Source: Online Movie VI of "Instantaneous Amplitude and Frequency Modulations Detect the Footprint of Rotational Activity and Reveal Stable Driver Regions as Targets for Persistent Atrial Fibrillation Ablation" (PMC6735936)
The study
The authors analyse frequency and amplitude changes in single electrical or optical signals during persistent atrial fibrillation, using computer simulations, isolated sheep hearts, pigs and patients, to locate rotational activity and possible drivers.

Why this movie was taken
It belongs to the set used to test a single-signal algorithm against optical phase mapping. An explanted, Langendorff-perfused sheep heart with persistent fibrillation (induced by high-rate atrial pacing) was stained with the voltage dye Di-4-ANEPPS, with motion stopped by blebbistatin. The view is the epicardium of the left atrial free wall, 80×80 pixels about 0.43–0.62 mm apart; some corners are masked. Colour gives the phase of the optical action potential at each pixel (no colour key shown). White + marks are pixels the algorithm tags positive; solid white marks are probably phase singularities, points where all phases converge. The printed clock runs from 0 to 4980 ms, about 10 ms per distinct frame.

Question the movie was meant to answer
How does activation move across the mapped surface, and where and when do the algorithm's tags appear relative to the phase singularities?

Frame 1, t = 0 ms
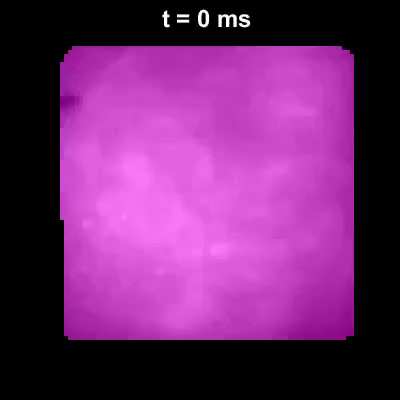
The tissue is a sheet of left atrial myocytes, roughly 34–50 mm across, in a heart that persistent fibrillation has probably remodelled. In atrial muscle generally, sodium current fires each cell's upstroke, gap junctions pass the current to neighbours, and potassium currents repolarize the cell, leaving a refractory tail that normally stops re-excitation. If recovery is short or uneven, a wavefront can curl round its own tail and re-enter. Di-4-ANEPPS reports membrane voltage, and blebbistatin blocks myosin so that contraction does not distort the signal. Phase places each site within its excitation–recovery cycle; a rotor would bring all phases together at its pivot. The experiment asks whether single-site changes in frequency and amplitude reveal such pivots.

At 0 ms the whole sheet carries one value at the very end of the phase scale, with no phase boundary, singularity or algorithm tag. Another fibrillation recording in this set opens with exactly the same uniform value, so this is probably a start-up placeholder of the phase calculation and not myocytes firing or resting together. The dark strip at one lateral edge differs in brightness, not clearly in phase, so it is no evidence of a wave entering or leaving, and the mottling is probably background fluorescence. This frame therefore says nothing about whether the myocytes are resting, excited or recovering, and re-entry may already be present on this surface, outside the view or deeper in the wall.

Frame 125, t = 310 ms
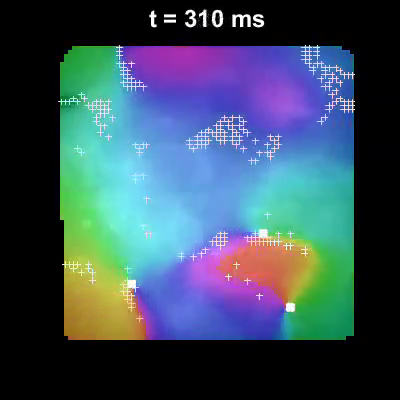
The left atrial sheet is now re-entering: two counter-rotating waves pivot in its lower half, a figure-of-eight arrangement, and each turns nearly twice by 310 ms. Sites recur in phase roughly every 150 ms (6–7 Hz). A front ascends between the pivots and merges with activation arriving separately from above, while returning limbs descend on both sides. Probably recovered tissue ahead of each wave's tip keeps the circuits alive. One pivot then drifts several millimetres outward, and a third, oppositely rotating to it, appears lower down by 250 ms, perhaps by wavebreak or entry from the edge. A clockwise pivot in the upper lateral corner lasted about 200 ms, then vanished.

Tags first crowd that corner, falling by about half as its singularity goes, and gather near the two main pivots. They also persist at non-pivot sites, perhaps where waves meet or conduct unevenly, and largely miss the newest singularity, suggesting tagging needs signal history.

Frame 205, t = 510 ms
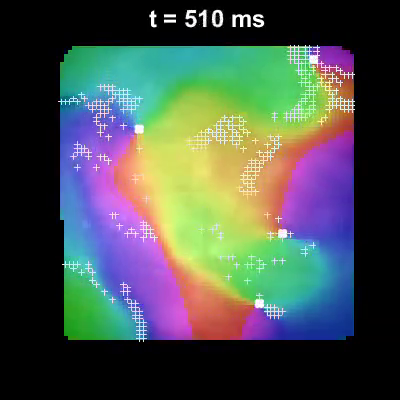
Re-entry persists, but the left atrial sheet has reorganized it. The lower lateral pivot fades, reappears briefly around 400–450 ms and is lost again, so the figure-of-eight now turns on the other two lower pivots. Each wave passes through the narrow gap between them, fans out and curls back outside both, every 140–155 ms, while the pivots wander a few millimetres.

A clockwise pivot re-forms near the upper border by 330–340 ms, about 50 ms after one with the same rotation was lost at that site, and makes about one and a quarter turns while drifting roughly 9–12 mm downward. Return to the same place suggests tissue that breaks waves readily, perhaps through local fibrosis or uneven refractoriness. The opposite upper corner shows a singularity for the first time at 480 ms.

Tags already marked both upper sites before these singularities appeared, the opposite corner by about 400 ms. Around the lowest pivot they thicken only by about 380 ms, supporting a history requirement. The persistent central tags lie where descending and pivot-driven fronts converge, so not every tag marks rotation.

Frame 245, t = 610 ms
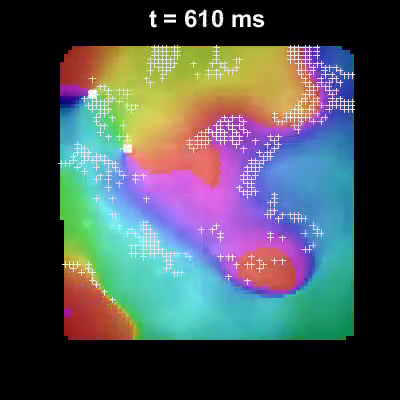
The left atrial sheet moves its visible re-entry from the lower gap to the upper lateral region. The two lower pivots, counter-rotating, converge from about 560 ms and vanish by 610 ms, consistent with mutual annihilation. Probably the tissue between them was still refractory, so the entering wave was squeezed, then blocked. The patch they enclosed now leads its surroundings in phase, perhaps from earlier activation or intramural breakthrough.

Meanwhile the clockwise upper pivot persists and drifts 3–4 mm. By 560 ms a counter-clockwise partner appears nearer the border, where an ascending front meets an abrupt phase boundary; local block there would break the wave. Activation passes between the two pivots, spreads over the upper sheet and descends, forming a new figure-of-eight. The opposite upper-corner singularity is gone by 530 ms.

Tags lined the partner's site before it formed, but also persist around the extinguished corner and lower sites, so they seem to mark vulnerable tissue or recent history, not only current pivots.

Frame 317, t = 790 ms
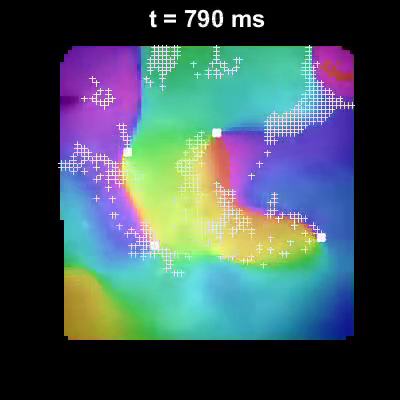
The left atrial sheet dismantles its upper lateral circuit and builds two back-to-back figure-of-eights. A new opposed pair opens at 630 ms along the edge of the patch left by the earlier annihilation, so the lower circuit was interrupted for only about 40 ms. The upper clockwise pivot is lost by 670 ms; a clockwise one is back nearby at 700 ms, and the counter-clockwise partner drifts down to it, both vanishing by 740 ms, consistent with annihilation. Meanwhile the opposite upper corner, which held one singularity earlier, breaks waves again as an opposed pair from 650–660 ms. Its counter-clockwise member drifts about 9–13 mm inward and pairs with the clockwise pivot, which slides along the edge of later-activated tissue, probably a functional line of block. By 790 ms excitation, which partly descended from above, leaves the centre in two directions: between this pair, and oppositely between a lower counter-clockwise pivot and a clockwise one newly visible above it.

Dense tags marked that corner, the central arrival site and the lower pivot's site beforehand, then thinned centrally as the pivot arrived, favouring vulnerable or previously disturbed tissue over instantaneous rotation.

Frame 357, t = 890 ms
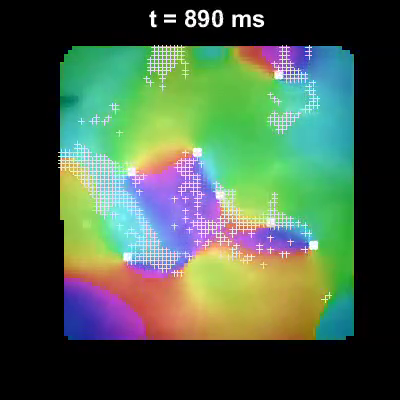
The left atrial sheet keeps its central re-entry alive by refilling the core. Over about 0.6 of a cycle, the upper opposed pivots drift a few millimetres closer. Activation leaves the centre and joins a front entering from the upper lateral edge. It passes outside both pivots, then descends again through the gap between them.

The lateral clockwise pivot jumps about 9–13 mm inward along the arc of block by 820 ms, through a short-lived extra pair, which suggests wavebreak rather than steady drift. From 860 ms another opposed pair opens further along the arc, and by 890 ms activation crosses back into the centre beside it. Probably tissue there has recovered unevenly. A lower patch, separately early at 860 ms, spreads up toward the centre, perhaps as intramural breakthrough. The recurrently breaking upper corner regains a clockwise pivot, which drifts inward.

Tags marked the arc and that corner before their new singularities, then thickened along the arc. A dense band also grows between the two pivots on the opposite side, again favouring unstable tissue over pivots alone.

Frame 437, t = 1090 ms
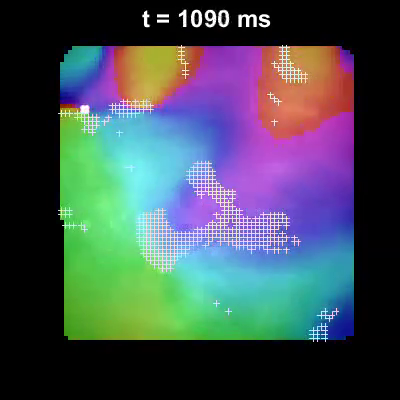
The left atrial sheet loses its central re-entry, and broad waves take over. The upper counter-clockwise pivot and the clockwise one from the arc meet and are gone by 940 ms; a clockwise singularity from the other upper pivot then runs out to the lateral edge and is lost by 980 ms. The others crowd around a shrinking patch below the centre, down to a close pair by 1020 ms that is gone by 1030 ms, consistent with mutual annihilation. A front from the repeatedly breaking upper corner, now without a visible singularity, sweeps across the sheet about every 130 ms, slightly faster than the earlier 140–150 ms.

The core falls behind: from 1020 to 1090 ms its phase barely advances while its surroundings pass through about half a cycle and nearly rejoin it. Probably the core was still refractory and missed a beat. A brief singularity pair at its edge disappears, leaving no central pivot.

From 1000 ms, new singularities line phase boundaries near the opposite upper corner; one clockwise pivot remains. Tags thin along the old arc but persist densely around the core after its pivots vanish, favouring recent disturbance over ongoing rotation.

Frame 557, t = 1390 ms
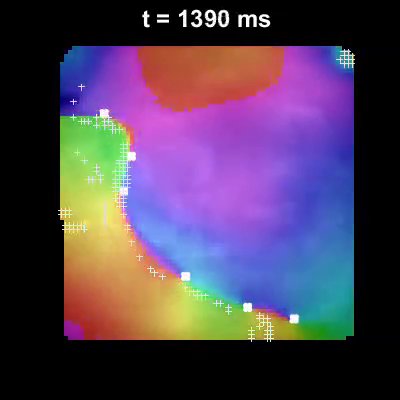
The left atrial sheet settles into repeating activation: broad waves descend from the upper border about every 155 ms, slower than the earlier 130 ms. The old core conducts smoothly again, so its missed beat did not become lasting block. The surviving clockwise pivot near the opposite upper corner turns just over twice while drifting some 8–11 mm inward.

Phases now crowd along an arc separating the centre from the lateral tissue, which fires about 95 ms after the centre and loses ground with each beat. An opposed singularity pair opens on the arc by 1160 ms, is gone by 1250 ms and re-forms by 1320–1340 ms, so slow or blocked conduction probably recurs here with each beat. By 1390 ms five singularities line the arc and a sixth sits near its lower end. The lateral tissue has by then slipped past half a cycle late, so across the middle of the arc it appears ahead of the centre's next beat. It is excited from above and around the lower end, with fronts converging in the lower corner.

Core tags clear by 1160 ms, favouring recent history over fixed vulnerability there. Arc tags are still sparse when singularities first appear, then thicken along its upper part by 1340–1390 ms.

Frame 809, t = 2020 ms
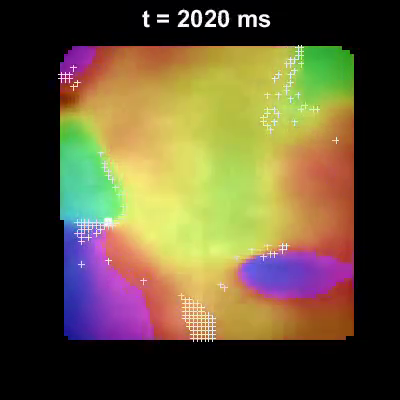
The left atrial sheet replaces its long arc of disturbed conduction with two smaller trouble spots, while most myocytes still activate about every 150 ms. Phase across the arc's middle becomes smooth by 1500 ms, with the lateral tissue firing just ahead of the centre after having fallen one beat behind it, so the block there was probably functional. A clockwise singularity lingers at the arc's lower end until about 1650 ms. A lateral-edge pocket stays out of step, by up to half a cycle, and singularities recur along its border from 1670 ms. Each time the upper one is clockwise and the one below it counter-clockwise, which suggests the same break repeated by successive waves. From 1880 ms another clockwise pivot appears at the pocket's lower edge; the other two merge by 1920–1930 ms and leave it alone at the lower tip.

On the opposite side, lower tissue falls behind. Three singularities outline this patch at 1920 ms; by 2020 ms it is a late island without any, probably reached last through slow or partly refractory tissue.

Tags marked the patch's upper edge from 1500 ms, before singularities were seen there. They also fan inward from the upper corner and fill a lower-border block without pivots.

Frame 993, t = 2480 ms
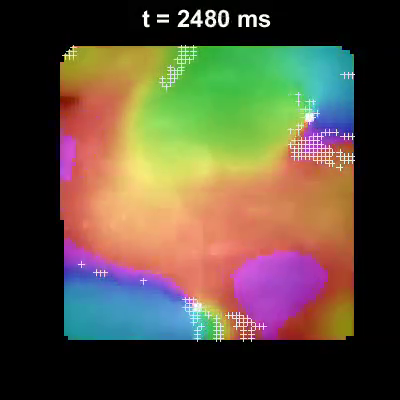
The left atrial sheet shifts re-entry back to the upper corner opposite the lateral pocket. There, myocytes run increasingly ahead of their neighbours until the steep phase gradient breaks into two opposed pivots by 2140–2150 ms. They separate, and activation briefly passes between them into the corner. By about 2370 ms the outer pivot is gone, probably across the edge of the view. The inner, counter-clockwise pivot turns just over twice at roughly 145–150 ms per turn, wandering within about 4–7 mm. Waves descend past it, curve up into the corner and return, perhaps anchored loosely by uneven recovery or fibrosis.

The lateral pocket rejoins the sheet and its pivot is lost by 2130 ms. Below it, the lower lateral tissue now falls behind instead: it fires only about every 175 ms, and its lag on the centre grows from about a third to nearly half a cycle. The late lower island breaks a brief singularity pair at 2030–2080 ms, then catches up to a small lag. Singularities appear at the lower border: a close pair at 2330 ms and a counter-clockwise one at 2480 ms.

Tags occupied both sites before their pivots formed, so the pivot-free lower block may have been an early sign of instability. New upper-border tags have no pivot yet.

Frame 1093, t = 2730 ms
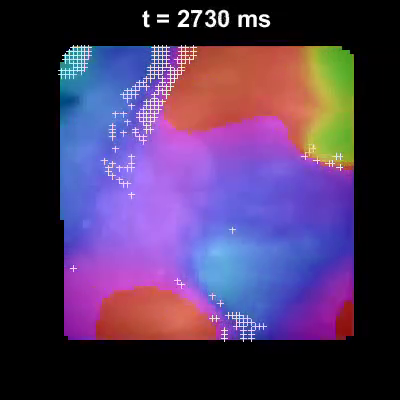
The left atrial sheet loses its visible re-entry, returning to broad waves. The upper-corner pivot makes most of one more turn, drifts roughly 5–7 mm outward and is gone by 2610–2620 ms, probably across the edge of the view, so its anchoring was weak. That corner still leads, with a steep phase step below it, and waves descend from it.

Lower lateral tissue begins about half a cycle behind the centre and keeps losing ground, firing every 170–180 ms while the centre fires about every 145–150 ms. From 2520–2540 ms it has slipped so far that it appears ahead of the centre's next beat by about a third of a cycle. Counter-clockwise singularities move out along its border to the lateral edge as this happens, one to three per view, and none remains by 2690 ms; slipping by one beat with repeated wavebreak fits better than a stable rotor. By 2730 ms the lead is only about a tenth of a cycle, smoothing that border. The late lower island persists, lagging slightly.

Tags outlast the upper pivot until about 2720 ms, then thin, and are sparse at the lower border's lateral singularities. From 2620 ms dense tags appear abruptly down the upper-lateral gradient, where tissue lags without a pivot, suggesting they register uneven cycle timing.

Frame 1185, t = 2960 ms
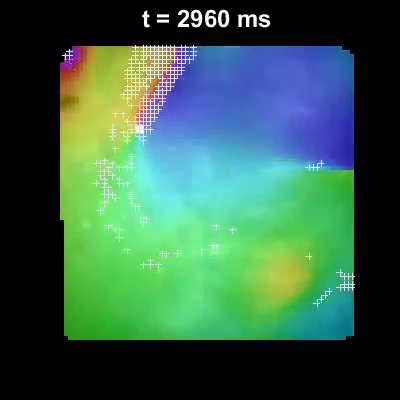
The left atrial sheet begins to re-enter again, now at the upper-lateral phase gradient. Broad waves still descend from the upper border about every 135–140 ms, but lateral myocytes fall further behind, by up to about half a cycle. A strip along the gradient lags even more, and at 2890 ms an opposed singularity pair opens on it. The upper partner moves up the strip and is gone by 2910 ms, while the clockwise pivot stays at the lower end and shifts only 2–3 mm by 2960 ms. Activation descends medial to the strip, curls round its lower end and climbs the lateral side, so the strip is probably a line of functional block. About half a turn is visible, so a sustained rotor is unproven.

Near the opposite upper corner, a close singularity pair at 2770 ms is gone by 2810 ms, though the phase step remains. The lower lateral lead disappears, and the late island shrinks.

Dense tags marked the strip about 270 ms before its pivot, strengthening the link with vulnerable tissue. Newer scattered tags curve toward the centre without pivots, while lower-border tags clear.

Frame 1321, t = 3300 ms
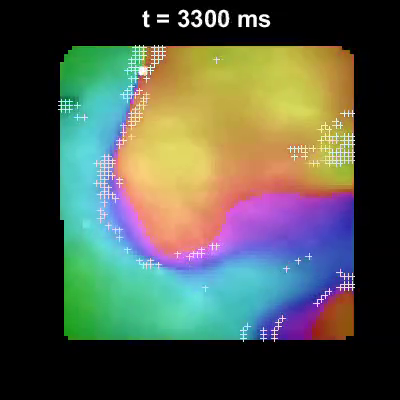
The left atrial sheet sustains re-entry at the upper-lateral block, then disperses its pivot along that line. The clockwise pivot lasts through about two cycles of 140 ms, wandering 2–5 mm. Activation descends medially, rounds the block's lower end and climbs laterally. An opposed partner reappears above by 2980 ms and is gone at the upper border by 3130 ms. By 3210–3240 ms three singularities line the block, alternating in rotation; the lower two then vanish, leaving a clockwise one about 9–12 mm higher. This fits wavebreak and annihilation better than drift.

The phase step extends into a long arc, with lateral tissue lagging by half a cycle. An opposed singularity pair opens at its lower end by 3150 ms and is gone by 3260 ms, probably transient block. The late island disappears, while the neighbouring lower corner increasingly leads, so its wave converges with descending activation.

Sparse central tags preceded the lower pair by over 200 ms. Upper-strip tags thin; new edge tags lack pivots.

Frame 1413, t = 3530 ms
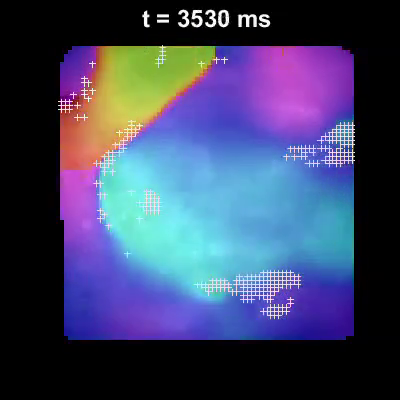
The left atrial sheet moves its disturbance along the lateral block, but completes no visible re-entry. Many singularities line the arc at 3340–3360 ms. The upper two, of opposite rotation, slide together and are gone by 3400 ms, consistent with annihilation. A lower counter-clockwise pivot drifts 8–11 mm up the arc from 3340 to 3490 ms, turns about 0.8 of a cycle and is lost by 3530 ms. Meanwhile an upper-lateral wedge fires 80–110 ms after medial tissue, and its lag passes half a cycle, so lead and lag become ambiguous; an opposed pair on its edge at 3500–3520 ms marks this slip, probably across slow or blocked conduction.

Near the lower border, an opposed pair brackets a small late patch from 3360 to 3440 ms; the patch then shrinks and rejoins its surroundings by 3490 ms, suggesting delayed recovery. From 3420 ms a round patch near the opposite upper corner leads its neighbours, perhaps through intramural breakthrough. By 3530 ms tissue above and below leads the centre, consistent with converging waves.

Dense lower tags develop after the pair appears and outlast it, favouring signal history; new central tags lack pivots.

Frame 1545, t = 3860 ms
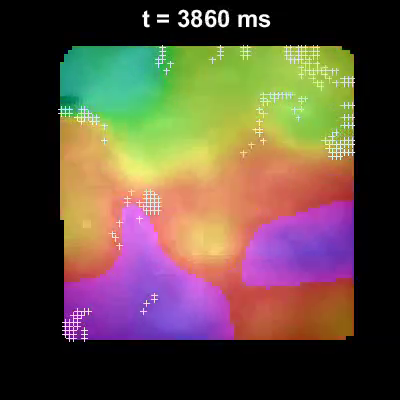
The left atrial sheet fails to turn its lateral block into sustained re-entry and returns to broad waves about every 140 ms. By 3580 ms a central band lags the tissue above, below and lateral to it by up to about half a cycle. An opposed pair of singularities brackets its steep lateral edge, persists at 3640 ms and is gone by 3660 ms. The late core then shrinks to a narrow strip, so the block was probably functional, relieved as recovery evened out.

The upper-lateral wedge rejoins smoothly by 3640 ms, firing just ahead of medial tissue, but only because its growing delay has carried it one beat behind: medial tissue has fired four times since about 3280 ms and the wedge three. A singularity sits at its extreme corner at 3670–3710 ms, then a smooth gradient shows the corner leading and activation descending from it. At 3860 ms a late tongue and a late island remain lower down, without pivots.

The opposite edge briefly falls out of step, with two singularities at 3640 ms, and rejoins by 3750 ms. Tags preceded that pair and the corner singularity, but the core cluster persists and new upper-corner tags lack pivots.

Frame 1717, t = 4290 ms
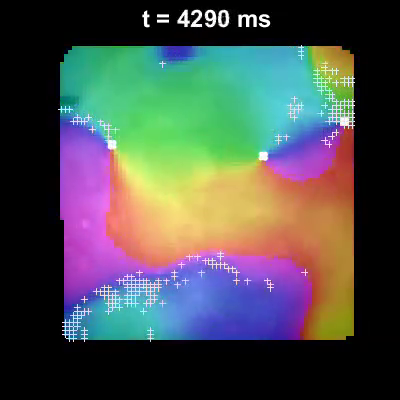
[clock t = 4290 ms] The left atrial sheet rebuilds a broad figure-of-eight. An opposed singularity pair opens at the upper-lateral edge by 4000 ms; by 4080 ms one clockwise pivot remains. Near the opposite upper corner, the round patch again runs ahead until two pivots bracket its lower border. Its recurrence fits repeated breakthrough, although re-excitation from below could also advance it.

From 4080 ms the clockwise pivot and the patch's counter-clockwise pivot persist for about one and a half 140-ms cycles, wandering 3–6 mm and staying roughly 17–26 mm apart. Activation descends between them and climbs back on both sides. A third, less steady singularity, now clockwise, lies near the edge. The descending wave reaches the lower lateral corner almost a cycle late, suggesting slowed conduction, while the opposite lower corner leads.

Tags marked both upper sites beforehand, then thin around the counter-clockwise pivot, perhaps because established rotation regularizes its signal. Core tags clear by 3930 ms; dense new lower tags follow the late gradient without pivots.

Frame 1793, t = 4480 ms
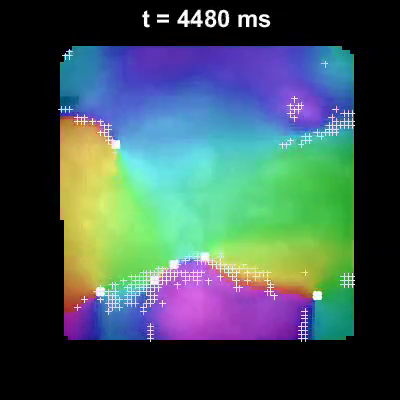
The left atrial sheet breaks its broad figure-of-eight and develops a lower line of block. The edge singularity is gone by 4330 ms; the main counter-clockwise pivot shifts about 6–9 mm outward and disappears by 4450 ms, probably across the edge of the view. Activation then descends through that side without a visible loop. The opposite clockwise pivot persists for about one and a quarter more cycles of 145–150 ms, wandering within 4–6 mm.

Across the lower tissue the late gradient steepens toward a half-cycle step. Two opposed singularities lie on it by 4360 ms and five line it by 4480 ms. The outer lateral one is counter-clockwise and makes about three-quarters of a turn: activation rounds that end, while crossing the middle steeply, probably slowly. The later crowd suggests wavebreak along partly refractory tissue rather than five rotors.

Tags filled this line about 150 ms before its pivots, so the earlier pivot-free tags probably marked emerging instability. Tags in the extreme upper corner thin, but those along the nearby gradient outlast its pivots.

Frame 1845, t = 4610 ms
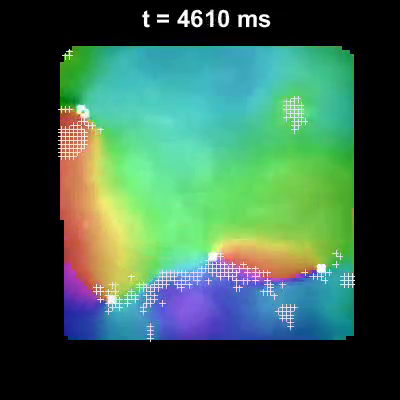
[clock t = 4610 ms] The left atrial sheet moves its clearest re-entry down to the lower line of block. The upper-lateral clockwise pivot jumps 3–4 mm outward by 4500 ms beside a brief second singularity, and both are gone by 4520 ms, consistent with annihilation. The lateral strip still lags but is now excited by spread from medial tissue. A close pair reappears at its upper end at 4610 ms.

The lower line's five singularities fall to three by 4570 ms, alternating in rotation and lasting nearly one 140-ms cycle, with the middle one shifting only about 1 mm. Between the lateral and middle pivots the phase gradient smooths, so recovered tissue probably lets activation climb to meet descending waves. Beyond, a late lens remains above the line, reached from above and around both ends.

Dense tags appear at the lateral edge just as its pivot leaves and then persist. Tags along the line remain, a new lower cluster has no pivot, and those on the opposite upper gradient clear as it smooths.

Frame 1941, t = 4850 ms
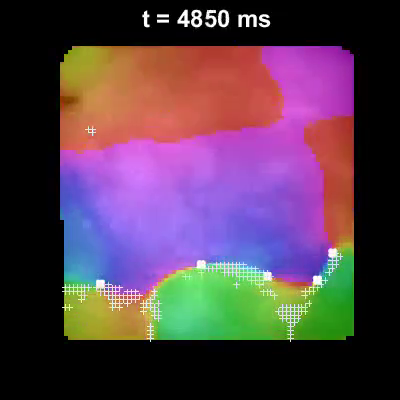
The left atrial sheet relieves its upper-lateral block and concentrates disturbance on the lower line, while the cycle lengthens slightly to about 150–155 ms. The close upper-lateral pair is gone by 4650 ms; one clockwise singularity returns at 4700 ms and is lost by 4770 ms as the strip's lag shrinks, probably through more complete recovery.

The late lens above the line shrinks and rejoins its surroundings by about 4700 ms. As it shrinks, extra opposed pivots open on the line at 4630 ms. A counter-clockwise one sweeps 9–12 mm along it toward a clockwise one, and both are gone by 4750 ms, consistent with annihilation. The counter-clockwise lateral pivot outlasts them, making one and a half turns while shifting only 2–3 mm. By 4770 ms it is alone, and lower tissue leads across most of the line, so activation climbs. A round lower patch leads its neighbours, perhaps through intramural breakthrough. The gradient then steepens, and by 4850 ms further pivots of alternating rotation line it, suggesting renewed wavebreak. Activation also ascends the opposite edge.

Tags persist along the line while its middle pivots are absent and mark the new outer sites beforehand, again favouring vulnerability or signal history. Upper tags largely clear; the triangular lower cluster remains pivot-free.

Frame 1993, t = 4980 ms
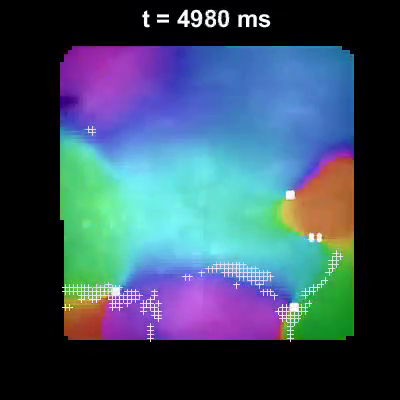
The left atrial sheet ends the recording with a broad lower figure-of-eight, simplified from the crowded line of block. The arch's two opposed pivots close on each other and vanish by 4920 ms, consistent with annihilation, as tissue above narrows its phase gap; probably more even recovery relieved the block. The counter-clockwise lateral pivot, present since about 4350 ms and now through some four turns within a few millimetres, shifts only 2–3 mm. Its clockwise partner drifts 4–6 mm, mostly downward. Both turn through most of a cycle here; activation climbs between them and descends outside both.

On the opposite edge, a patch increasingly leads and is excited early by 4980 ms, with new singularities on its border. Intramural breakthrough or entry from outside could explain this, although phase is less reliable at the record's end.

Tags barely change. Those on the arch outlast its pivots, and the clockwise pivot reaches the previously pivot-free triangular cluster, but the patch's new singularities are largely untagged. Most pivots still sit on tags while most tags hold no pivot, so tags cover rotation sites but also tissue recently or soon disturbed.

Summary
The left atrial sheet keeps fibrillating through short-lived re-entry that forms, breaks and moves. In atrial muscle, sodium current and gap junctions carry each wave, and refractory tissue behind it normally stops its return. Where recovery or conduction is uneven, a wave can break and curl back. Here paired, counter-rotating pivots turn in the lower sheet until about 590 ms, then around the centre (790–890 ms), which they leave by 1030 ms. Broad waves every 130–155 ms follow, with disturbance along a lateral arc. Single pivots turn about three times near an upper corner (2150–2600 ms) and two and a half times at the upper-lateral block (2890–3240 ms). A broad figure-of-eight runs from about 4070 to 4440 ms, and a lower line of block carries re-entry to the end. Two pivots reach about four turns: the lower clockwise one of the opening (to 590 ms) and the lateral counter-clockwise one of the ending (4350–4980 ms). Most lines of block later conduct smoothly, so they were probably functional. No pivot lasts the whole recording; intervals almost without visible singularities (2690–2880, 3720–3980 ms) suggest activation also arrives from outside the view or from deeper layers.

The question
The movie answers this partly. Activation alternates between broad waves, often descending from the upper border, and drifting or paired re-entry. Tags cover about 7% of the sheet at a time, yet about 95% of the singularities after 500 ms lie within roughly 1.5 mm of one, against about 30% when the tags are shifted by 1–3 s. The reverse is weak: only about one tag in eight lies within 2–3 mm of a current singularity, and at 2730 and 3860 ms tags remain without any. Tags usually arrive before a pivot (about 270 ms at the upper-lateral strip) and often outlast it, fading from most sites within about 400 ms. They therefore capture nearly all pivots but also tissue that is about to be, or has just been, disturbed; a multi-cycle analysis window could produce the same timing. Phase mapping itself can report rotation where activation is irregular (PMC9572396, in patients), so the crowds of alternating singularities along lines of block are weak evidence for rotors. Whether any tagged site drives fibrillation remains untested.

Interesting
1. The upper corner opposite the lateral side repeatedly breaks waves (480–890, 2140–2600 and 4070–4440 ms). Fibrosis, abrupt fibre-angle changes or short refractoriness could anchor this. I am moderately confident of the recurrence, but not of the cause. Histology registered to the map, and local refractory-period measurements, would test it.

2. Rounded patches run ahead of their neighbours (lower sheet near 860–890 and 4770 ms; near the upper corner at 3420 and 4060 ms). They could be breakthroughs from intramural or endocardial waves, which have been mapped in the human right atrium (PMC7047215), and would make the surface pivots partly secondary. Confidence is low to moderate, since re-excitation could also advance them. Simultaneous endocardial and epicardial mapping would help decide.

3. Patches beside lines of block fire more slowly and lose a beat. The core stalls at 1020–1090 ms. The lateral tissue (1110–1550 ms) and the upper-lateral wedge (3280–3680 ms) fire three times to their neighbours' four, and the lower lateral tissue (2150–2750 ms) four times to five. Each falls later beat by beat, slips past half a cycle as singularities line its border, then rejoins smoothly. This resembles Wenckebach-like block in tissue near its refractory limit, and could itself generate singularities without a rotor. Confidence is moderate, because phase processing can hide small deflections. Raw voltage traces, and pacing these patches at 120–170 ms, would test it.

